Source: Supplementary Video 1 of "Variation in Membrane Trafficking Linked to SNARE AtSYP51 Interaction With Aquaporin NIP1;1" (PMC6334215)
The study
The authors examine where the SNARE protein SYP51 and the aquaporin NIP1;1 are found in living Arabidopsis thaliana cells, whether they are associated, and what this means for membrane traffic to the vacuole and for arsenite tolerance. Earlier work placed SYP51 on the trans-Golgi network and the tonoplast (vacuole membrane), and NIP1;1 on the plasma membrane.

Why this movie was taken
It accompanies the co-expression experiments. An epidermal cell makes both tagged proteins: GFP::SYP51 (green) and RFP::NIP1;1 (red); yellow means both signals in the same pixels. In these experiments cotyledons were transiently transformed with Agrobacterium; the text cites the movie with observations at 72 h of co-expression, but its own caption gives no time. Single merged confocal view. No clock or scale bar is visible in the frames supplied. Frame interval is not stated, nor whether the frames are a time series or focal steps. Many frames are repeats.

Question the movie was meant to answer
Where are the two tagged proteins in the cell, do their signals overlap anywhere, and what do the labelled membranes look like through the recording?

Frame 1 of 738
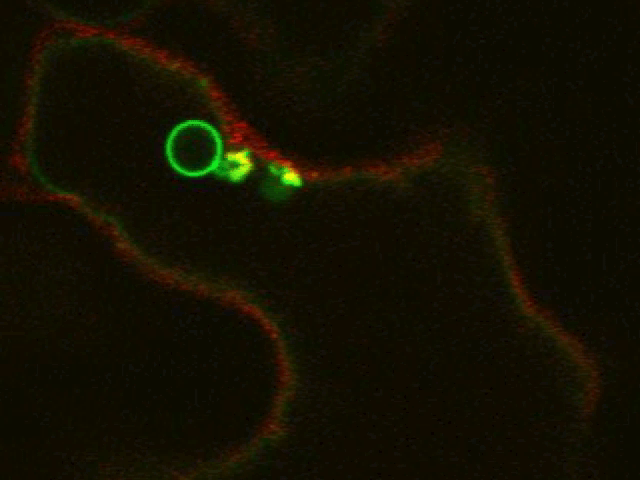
This cotyledon epidermal cell is a lobed pavement cell, filled almost entirely by its central vacuole, which presses the cytoplasm into a thin layer against the wall. Two membranes bound that layer: the plasma membrane outside, where earlier work placed the aquaporin NIP1;1, and the tonoplast inside, one of the known sites of the SNARE SYP51. Q-SNAREs such as SYP51 help membranes fuse on the route to the vacuole, so the experiment asks whether the two proteins ever share a compartment.

Here RFP::NIP1;1 follows the cell margin, while GFP::SYP51 forms a faint line just inside it, clearest in the end lobe, as expected for plasma membrane and tonoplast. In places the two lines lie too close to separate optically, so mixed signal there is weak evidence of sharing. SYP51 is far stronger on a smooth, dark-centred sphere at the vacuole's edge, probably a tonoplast-derived bulb, whose rim shows little NIP1;1. Beside it, two irregular clusters against the cortical layer carry both proteins strongly, the best candidates for a shared compartment. They could be folded tonoplast, gathered endosomal membrane or aggregates caused by overexpression. The dimmer SYP51-positive round body beside one cluster may be another sphere cut near its cap.

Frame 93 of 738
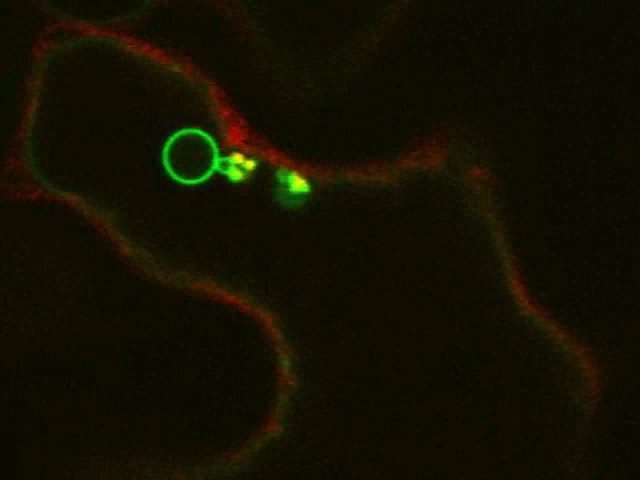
The membranes beside the large sphere rearrange while the sphere keeps its size and thin SYP51-rich rim, as a stable membrane-bound body would. The cluster next to it loosens into distinct parts: a small SYP51-lined ring touching the sphere, a SYP51-dominated lump, and spots nearer the cortex that also carry strong NIP1;1. This weakens the idea of one uniform aggregate and fits several packed vesicles or membrane folds holding the two proteins in different proportions. Whether the ring formed here or merely turned into view is unclear, and no fusion or budding is seen.

The second cluster shifts slightly along the cortex, and its dim round companion fades and then returns, most simply by moving through the focal plane. The cell outline hardly changes, favouring a time series over large focal steps. NIP1;1 also fills a thickened cortical pocket with little SYP51, perhaps internal membranes in local cytoplasm, so NIP1;1-rich material does not always attract SYP51.

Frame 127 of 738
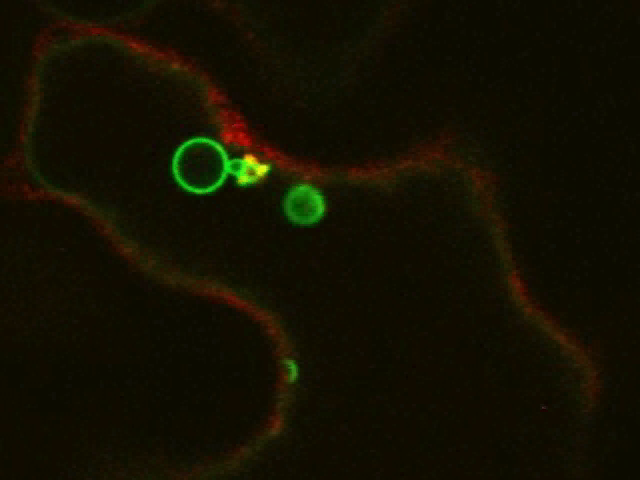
The vacuole's membrane bodies keep shifting position, and the dim body by the second cluster now reads as a separate sphere. It moves away from the cortex and gains a SYP51-rich rim around a dimmer centre, supporting the earlier guess of a sphere cut near its cap, now sectioned closer to its middle. Its cap carrying both proteins shrinks steadily and is gone, leaving little NIP1;1. The cap probably rolled or slid out of the focal plane; dispersal or loss of NIP1;1 would need more evidence.

The large sphere, small ring and first cluster drift together with their order intact, suggesting they are tethered or continuous. The cluster now shows membrane carrying both proteins around dark gaps, which favours packed vesicles or folds over a solid aggregate.

On the opposite cortex, a SYP51-rich arc with little NIP1;1 appears early and stays put, bowing into the vacuole. It is probably a small tonoplast bulge, either newly raised or just entering focus.

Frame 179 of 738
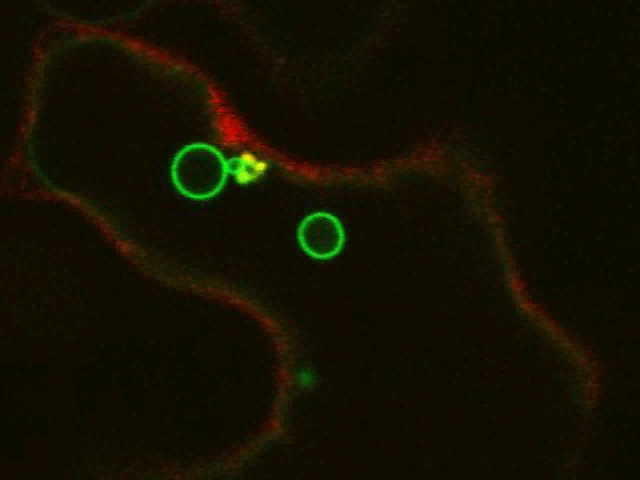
The second sphere travels steadily away from the cortex into the vacuole, with no link to the cortical layer visible in this plane. As it goes, its rim sharpens, its interior darkens and its outline widens slightly, as expected if a hollow sphere is now cut near its equator. The earlier internal signal was therefore probably out-of-focus membrane rather than SYP51 inside it. The consistent direction suggests it is being carried, perhaps by flow or by a tether outside the plane that pulls it as cytoplasm streams. Its whole rim carries SYP51 with almost no NIP1;1.

The small SYP51-rich arc on the opposite cortex closes into a spot, draws slightly inward and dims, so I would no longer call it a fixed bulge; it is a mobile body or a bulge tip leaving focus.

The large sphere, small ring and cluster stay joined. NIP1;1 remains concentrated in the cluster's cortex-facing spots, so the two proteins still overlap there but not on the smooth spheres.

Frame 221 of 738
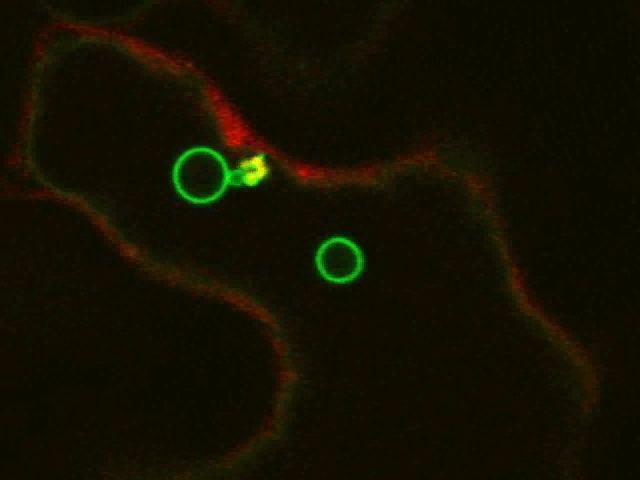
The second SYP51-rich sphere keeps moving deeper into the vacuole, by roughly two-thirds of its diameter, while the large sphere barely shifts. The cell outline also holds still, so something moves this body on its own rather than the whole specimen drifting. Its width and sharp rim now hold steady, which suggests the section stays near its equator and the sphere is neither swelling nor shrinking. Cytoplasmic streaming pulling on an out-of-plane tether remains a guess.

The first cluster turns or refolds beside the cortex: its separate spots give way to a compact, curved mass carrying both proteins around a dark notch. NIP1;1 now extends through most of it, so its earlier cortex-facing bias probably depended on the view. The small ring still bridges cluster and large sphere, but its centre fills in, as if cut off-centre. It and the sphere remain nearly free of NIP1;1, so the proteins stay sorted between touching membranes.

The SYP51 spot on the opposite cortex fades away in place, most simply by leaving focus.

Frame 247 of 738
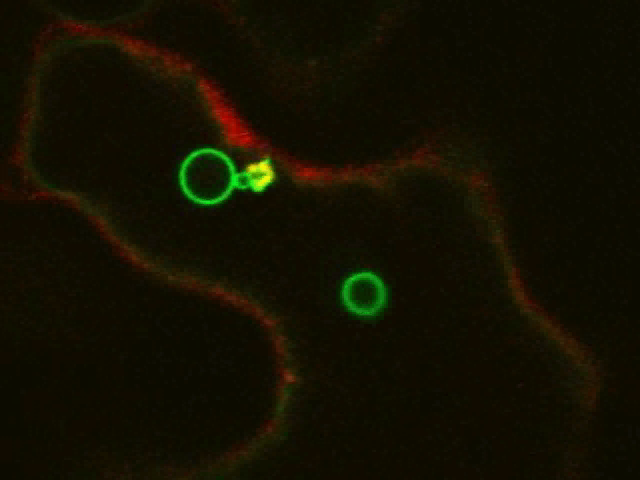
The second SYP51-rich sphere travels almost another diameter through the vacuole on the same heading, and now seems to move in depth too. Late in this stretch its rim dims, thickens and blurs, its centre fills with haze, and its outline narrows slightly, as expected when a hollow sphere is cut off its equator. The large sphere stays crisp, so a general focus change is unlikely. A tilted path would suit a body riding streaming cytoplasm above or below this plane, or drifting free in the vacuolar sap; no tether is visible to decide.

The large sphere, small ring and cluster edge along together with their order intact, further evidence that they are attached. The small ring regains its dark centre, supporting an earlier off-centre cut rather than SYP51 filling it. The cluster's dark notch narrows as it turns or folds tighter, while both proteins stay mixed in it. Neither sphere gains visible NIP1;1, so contact has not visibly spread it to the large sphere's membrane.

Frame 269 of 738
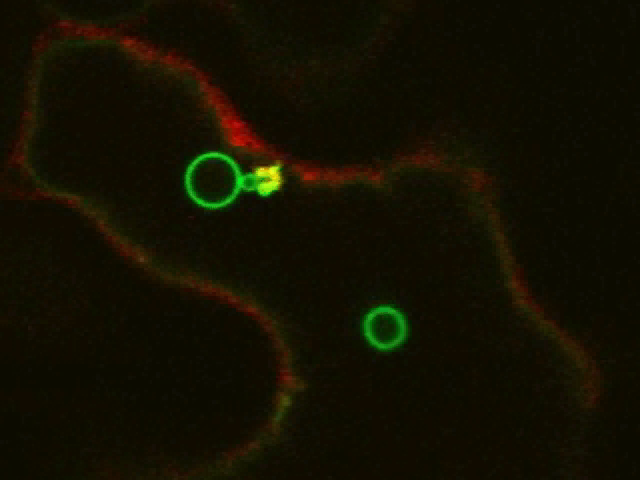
The second SYP51-rich sphere keeps crossing the vacuole, covering a little under one more diameter, at a steady pace at first and at about half that pace by the end. Its rim sharpens briefly on the way, but by the end its rim, its interior haze and its outline look much as they did at the start. It therefore still seems to be cut off its equator, neither returning to the plane nor leaving it, and SYP51 still marks the membrane rather than the contents. Slowing without a change of heading would suit a pull from irregular streaming, but free drift in the sap remains possible.

The large sphere, small ring and cluster slide slightly as one unit. The cluster opens into lobes around a dark notch, as a turning or loosening stack of membranes would, and both proteins remain mixed there.

The NIP1;1-rich cortical pocket thins at its far end while its thickest part shifts toward the cluster, which suggests that mobile cytoplasm carries this internal NIP1;1. On the opposite cortex a short SYP51-rich streak becomes clearer, perhaps tonoplast separating from the wall or membrane coming into focus.

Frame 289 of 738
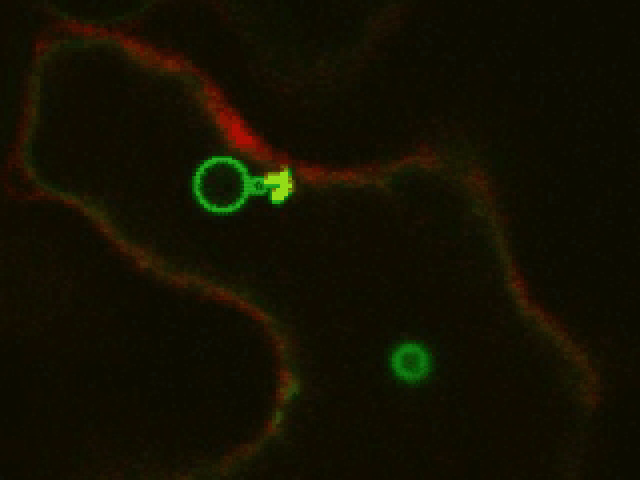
The second SYP51-rich sphere is still being carried through the vacuole, but unevenly: it advances slowly at first, then nearly triples its speed and ends close to one diameter further on. As it accelerates, its rim dims and thickens and its outline narrows by about an eighth, while the large sphere holds its size. It is therefore probably moving farther from its equator, rather than losing SYP51 or shrinking. Whether it is wobbling in depth or finally leaving the plane stays open. Stop-and-go motion fits a pull from irregular streaming, but convection in the vacuolar sap could do the same.

The large sphere, small ring and cluster shift together in a broadly similar direction but much less far, as expected if this chain is held near the cortex and the second sphere is freer. NIP1;1 stays mixed with SYP51 in the cluster and scarce on both spheres. The cluster's latest loss of internal detail comes with coarse pixelation, so it is not evidence of compaction or fusion.

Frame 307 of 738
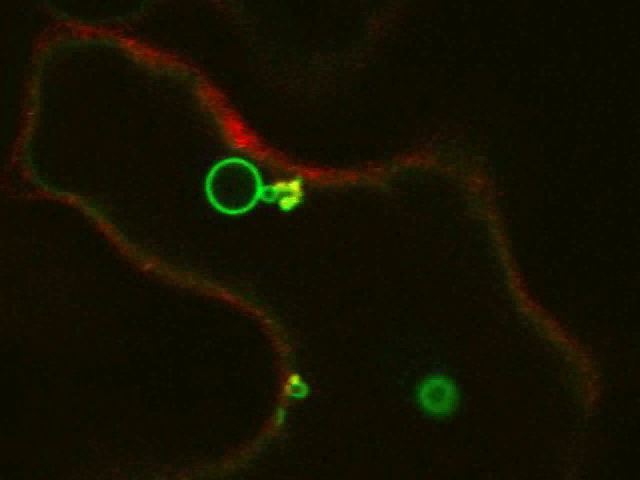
A small membrane body on the opposite cortex now resolves into a SYP51-lined ring around a dim centre. It sharpens gradually from a hazy patch, and near the end a bright spot carrying both proteins appears where the ring meets the cortex. Part of the signal there that I read as separating tonoplast is therefore this small ring, although a short SYP51-rich streak persists beside it. Gradual sharpening in place favours the body rising into focus, but new formation cannot be excluded. Its layout repeats that of the first cluster on a smaller scale: a SYP51-rich ring with little NIP1;1 touches a compact mixed domain, so this sorting is not unique to one site.

The large sphere, small ring and cluster slide along together while the chain tilts slightly, which suggests a flexible attachment. The cluster's lobes are distinct again, with both proteins still mixed.

The second sphere drifts about one more diameter with its rim still thick and dim, so it probably remains off its equator.

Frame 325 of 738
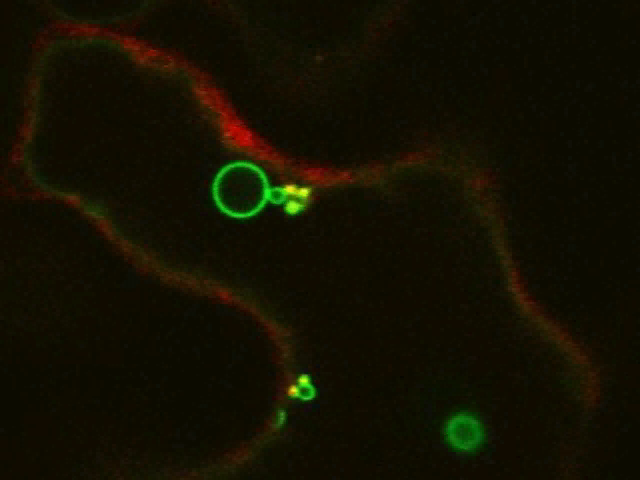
Both membrane assemblies now resolve into separate small bodies with different mixtures of the two proteins. On the opposite cortex, the small SYP51-lined ring sharpens around a dark centre, and a second spot brightens at its cortical side. This newer spot holds relatively more NIP1;1, while the first spot now looks SYP51-rich. In the first cluster the lobes give way to round spots, with more NIP1;1 in the two nearest the cortex and more SYP51 in the larger one facing the vacuole. This favours packed vesicles or tight membrane folds over a uniform aggregate. It also partly restores the cortex-facing NIP1;1 bias I had put down to viewing angle. Refocusing or rotation could reveal these parts, so fission is not shown.

The large sphere, its ring and the cluster slide together as before. The second sphere travels about one more diameter, and by the end its centre clears somewhat, suggesting another small shift in depth. All the ring and sphere membranes remain poor in NIP1;1.

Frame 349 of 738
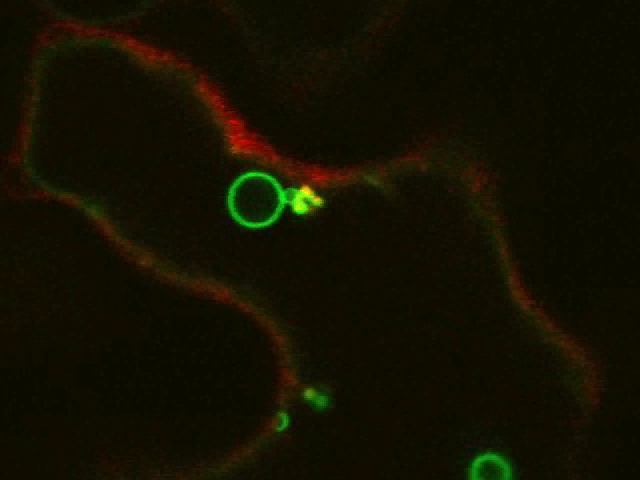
The small assembly on the opposite cortex leaves the cortical layer and moves into the vacuole, opening a dark gap behind it. Its spots and ring stay together as they travel, so they are probably attached to one another. The SYP51-rich spot dims first, the ring's centre then fills, and the spot carrying both proteins fades last, as expected for a body tilting and sinking out of focus rather than dissolving. Meanwhile the second sphere, just over one diameter further on, regains a crisp SYP51 rim and dark centre, so it was wobbling in depth, not shrinking.

The SYP51-rich streak left at the cortex opens into a small arc bowing into the vacuole, and a faint SYP51 strand angles off the cortex beyond the first cluster. Both look like tonoplast lifting or folding inward, possibly an early bulb, though a change of section could reveal them.

The large sphere's chain drifts together, and the cluster's spots close into a notched, lobed mass, with NIP1;1 still strongest on its cortical side.

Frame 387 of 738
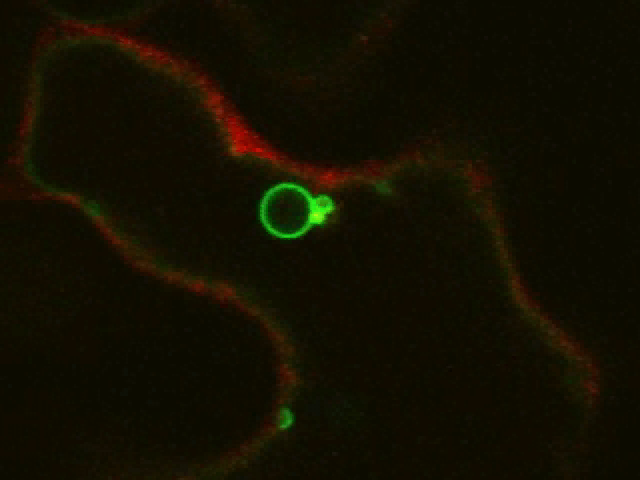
The large sphere's chain folds up instead of sliding as a line. The sphere advances about half its diameter while the cluster moves less, so the small ring between them drops from view and the cluster comes to lie against the sphere. By the end a SYP51-rich lump and a small dark-centred ring sit there, with only a dim haze of mixed signal on the far side. NIP1;1 therefore probably tilted out of focus with its part of the cluster; sorting or loss of it is not shown. Whether this is the original ring, swung round, or another one is unclear. The sphere keeps its size, and no fusion is seen.

The assembly that left the opposite cortex blurs and vanishes, its mixed spot going before the last SYP51 haze, so the order I gave earlier does not hold; sinking still fits best. The second sphere leaves the field with a crisp rim. The cortical SYP51 arc curls further round a narrowing dark gap. The strand beyond the cluster briefly opens into a tiny SYP51-lined loop, then closes to a small knob. Both are possible tonoplast folds, and the brief loop would suit a curled fold or small bulb passing through the plane.

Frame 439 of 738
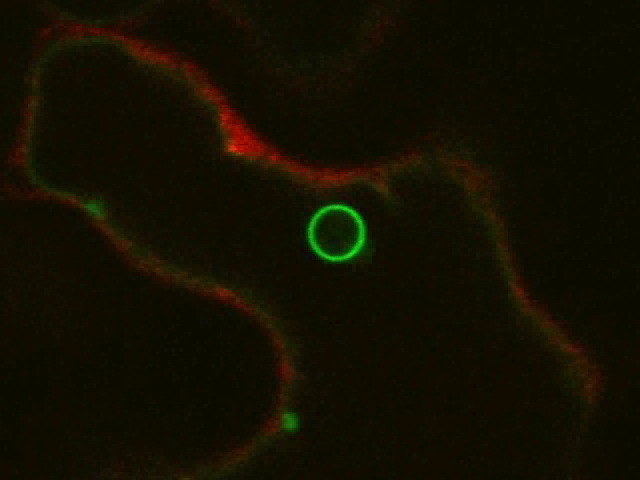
The large SYP51-rich sphere is now moving freely. It travels about one diameter along the vacuole and away from the cortical layer with no link visible in this plane, so my earlier idea that the chain is held near the cortex no longer fits. Its attached membranes disappear in order: the last NIP1;1-containing haze goes first, then the small ring loses its dark centre, and finally the SYP51-rich lump blurs to a faint smear. The sphere's rim stays crisp, so the whole assembly probably rotates, swinging its attachments above or below the plane. Fusion into the sphere is less likely, because they fade by blurring and the sphere is barely wider, but it isn't excluded.

On the opposite cortex, one SYP51-rich body brightens into a knob near the end lobe while a cup farther along fills in. The knob beyond the cluster's old site becomes a thin spur with faint mixed signal, continuous with the cortex, supporting a tonoplast fold or cytoplasmic strand. NIP1;1 remains concentrated in the cortical pocket, now wedge-shaped.

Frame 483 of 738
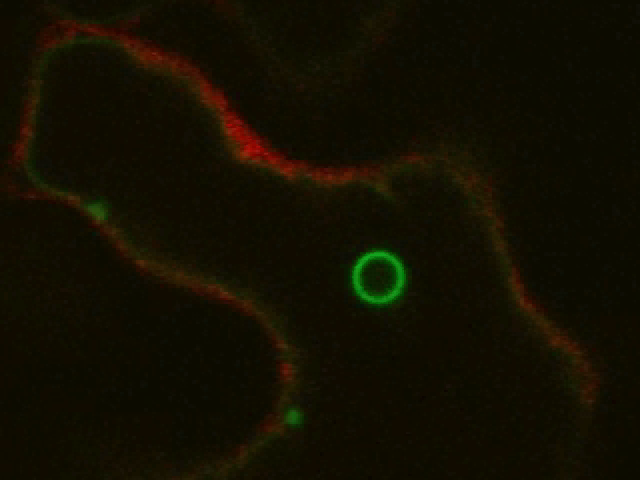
The large SYP51-rich sphere is carried farther into the vacuole, just over one diameter, creeping at first, then speeding up and slowing again at the end. This uneven travel resembles the second sphere's, so both are probably pushed by the same irregular forces, either streaming cytoplasm pulling from outside this plane or movement of the vacuolar sap. As it speeds up, its rim dims and thickens and its outline narrows slightly, as expected if it is now leaving its equator; shrinkage or loss of SYP51 is less likely. The last smear beside it disappears and no attachment returns, so rotation out of view, detachment and fusion all remain possible. NIP1;1 is still not visible on its rim.

The NIP1;1-rich pocket loses its sharp inward corner and flattens against the cortex, supporting mobile cytoplasm rather than a fixed membrane deposit. The SYP51 knobs and the spur stay in place, as cortex-anchored tonoplast folds would.

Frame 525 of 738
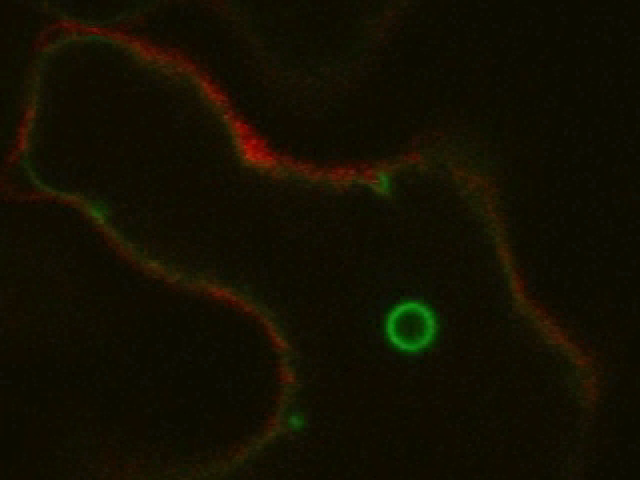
The large SYP51-rich sphere is carried about one more diameter through the vacuole at an uneven pace: steady at first, slower by about two-fifths midway and fastest at the end. Its rim dims and thickens and its outline narrows by roughly a tenth, while the centre stays dark. The section therefore probably lies well away from its equator by now; shrinkage is less likely but not excluded. No attachment reappears and no NIP1;1 is visible on its rim.

The tonoplast-associated structures at the cortex are less fixed than I said. The spur gains SYP51 signal late and opens into a small forked tip, as a membrane fold would if it were unfolding or rotating into focus. On the opposite cortex, the knob near the end lobe stays bright until late and only then begins to flatten and dim, while the other fades, partly returns and looks slightly separated from the cortical layer; focus could explain both.

The NIP1;1-rich pocket gathers back into a wedge, so its earlier flattening was reversible, which fits cytoplasm moving along the cortex.

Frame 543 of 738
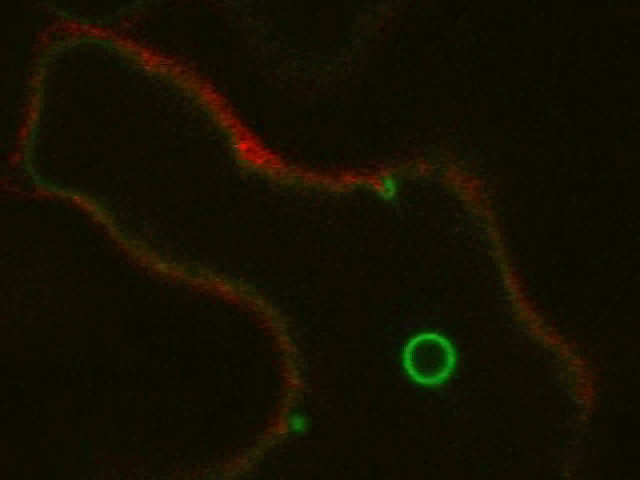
The SYP51-positive spur on the cortex now forms a tiny, dark-centred loop. It passes through hooked, partly open shapes, and a bridge with some NIP1;1 signal keeps it joined to the cortical layer. This supports a curled tonoplast fold or a small bulb on a neck rather than a solid aggregate. The cell's margins all draw inward during this stretch, by up to about a fifth of the large sphere's diameter, most simply because the section is moving toward the cell's roof or floor. A fold coming into the section is therefore at least as likely as new bulb formation, and no release is seen. The bridge again places mixed signal beside SYP51-rich membrane, though cortical NIP1;1 may simply lie too close to resolve.

The large sphere advances about two-thirds of its diameter, faster than before. Its rim becomes thinner and crisper, its interior darkens and its outline widens slightly, supporting a return toward its equator, as a shifting section could produce, rather than growth. It still shows no NIP1;1 or attached membranes.

On the opposite cortex, the knob near the end lobe flattens away while the farther one brightens in place. The NIP1;1-rich pocket spreads along the cortex again. The new section could account for these changes as well as mobile cytoplasm or membrane.

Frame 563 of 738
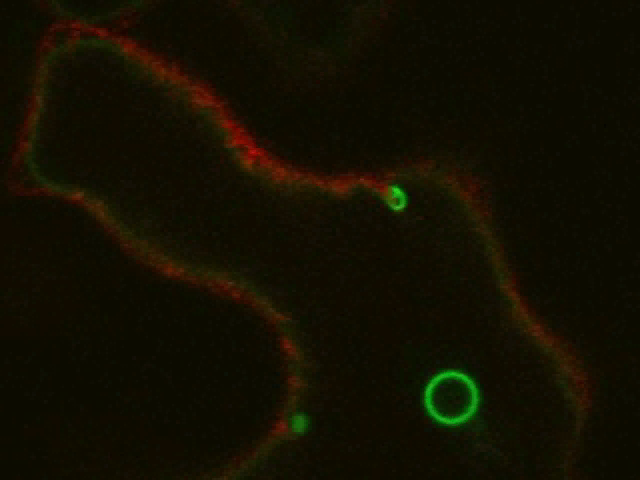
The small SYP51-rich loop on the cortex is becoming a clear hollow ring that stands farther into the vacuole. It first narrows and blurs, then reopens around a dark centre, brightens and enlarges, ending about half its width farther into the cell. Mixed signal still fills the side joining it to the cortex, while its vacuole-facing rim is nearly free of NIP1;1. This strengthens the case for a tonoplast bulb on a neck and repeats the pairing of a SYP51-rich ring with a mixed domain. The cell's margins are still drawing inward as the section shifts, so growth and movement into the section remain hard to separate. However, the cortex beside the ring moves only about a quarter as far as the ring does, so some of the displacement is probably the ring's own. It has not detached.

The large sphere is carried about four-fifths of its diameter, slowing toward the end. Its rim stays crisp and NIP1;1-poor, and its outline widens a little more, as expected if the section is nearing its equator. A faint SYP51 haze appears just ahead of it, perhaps membrane entering the section.

The NIP1;1-rich pocket becomes dimmer and more ragged, which could be moving cytoplasm or simply the new section, while the opposite knob widens a little in place.

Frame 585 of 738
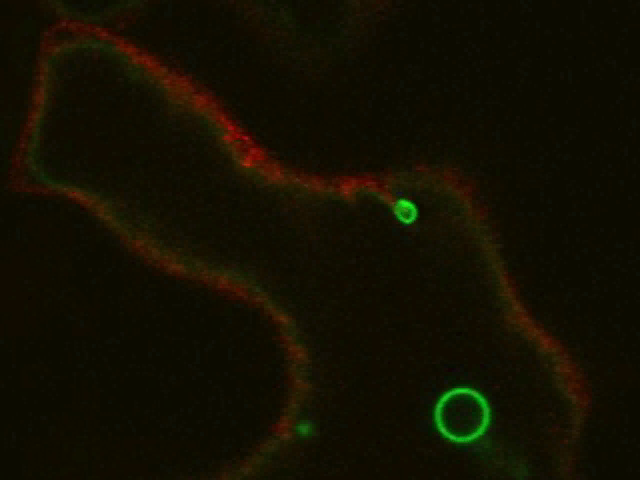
The small SYP51-rich ring is drawn off the cortex, stretching its connection into a thin strand. It moves steadily into the vacuole by most of its own width, while its rim brightens and closes into a rounder outline. The mixed signal that filled its cortex-facing side now lies mainly in the strand, so NIP1;1-containing material probably sits at or beside the neck rather than around the bulb. This supports a tethered tonoplast bulb; no release is seen. The cell's margins still draw slightly inward as the section finishes shifting, but the cortex beside the ring moves far less than the ring, so the gap between them has really widened.

The large sphere slows to about a third of its diameter, in nearly the same direction and over a similar distance as the ring. A shared flow in the vacuolar sap could drag both and stretch the neck, but the sphere has slowed sharply while the ring has kept its pace, so separate pulls from streaming cytoplasm are as likely. The SYP51 haze ahead of the sphere becomes a faint streak reaching its edge, perhaps a strand or returning attachment. The opposite knob shifts slightly inward, shrinks and dims, probably leaving focus.

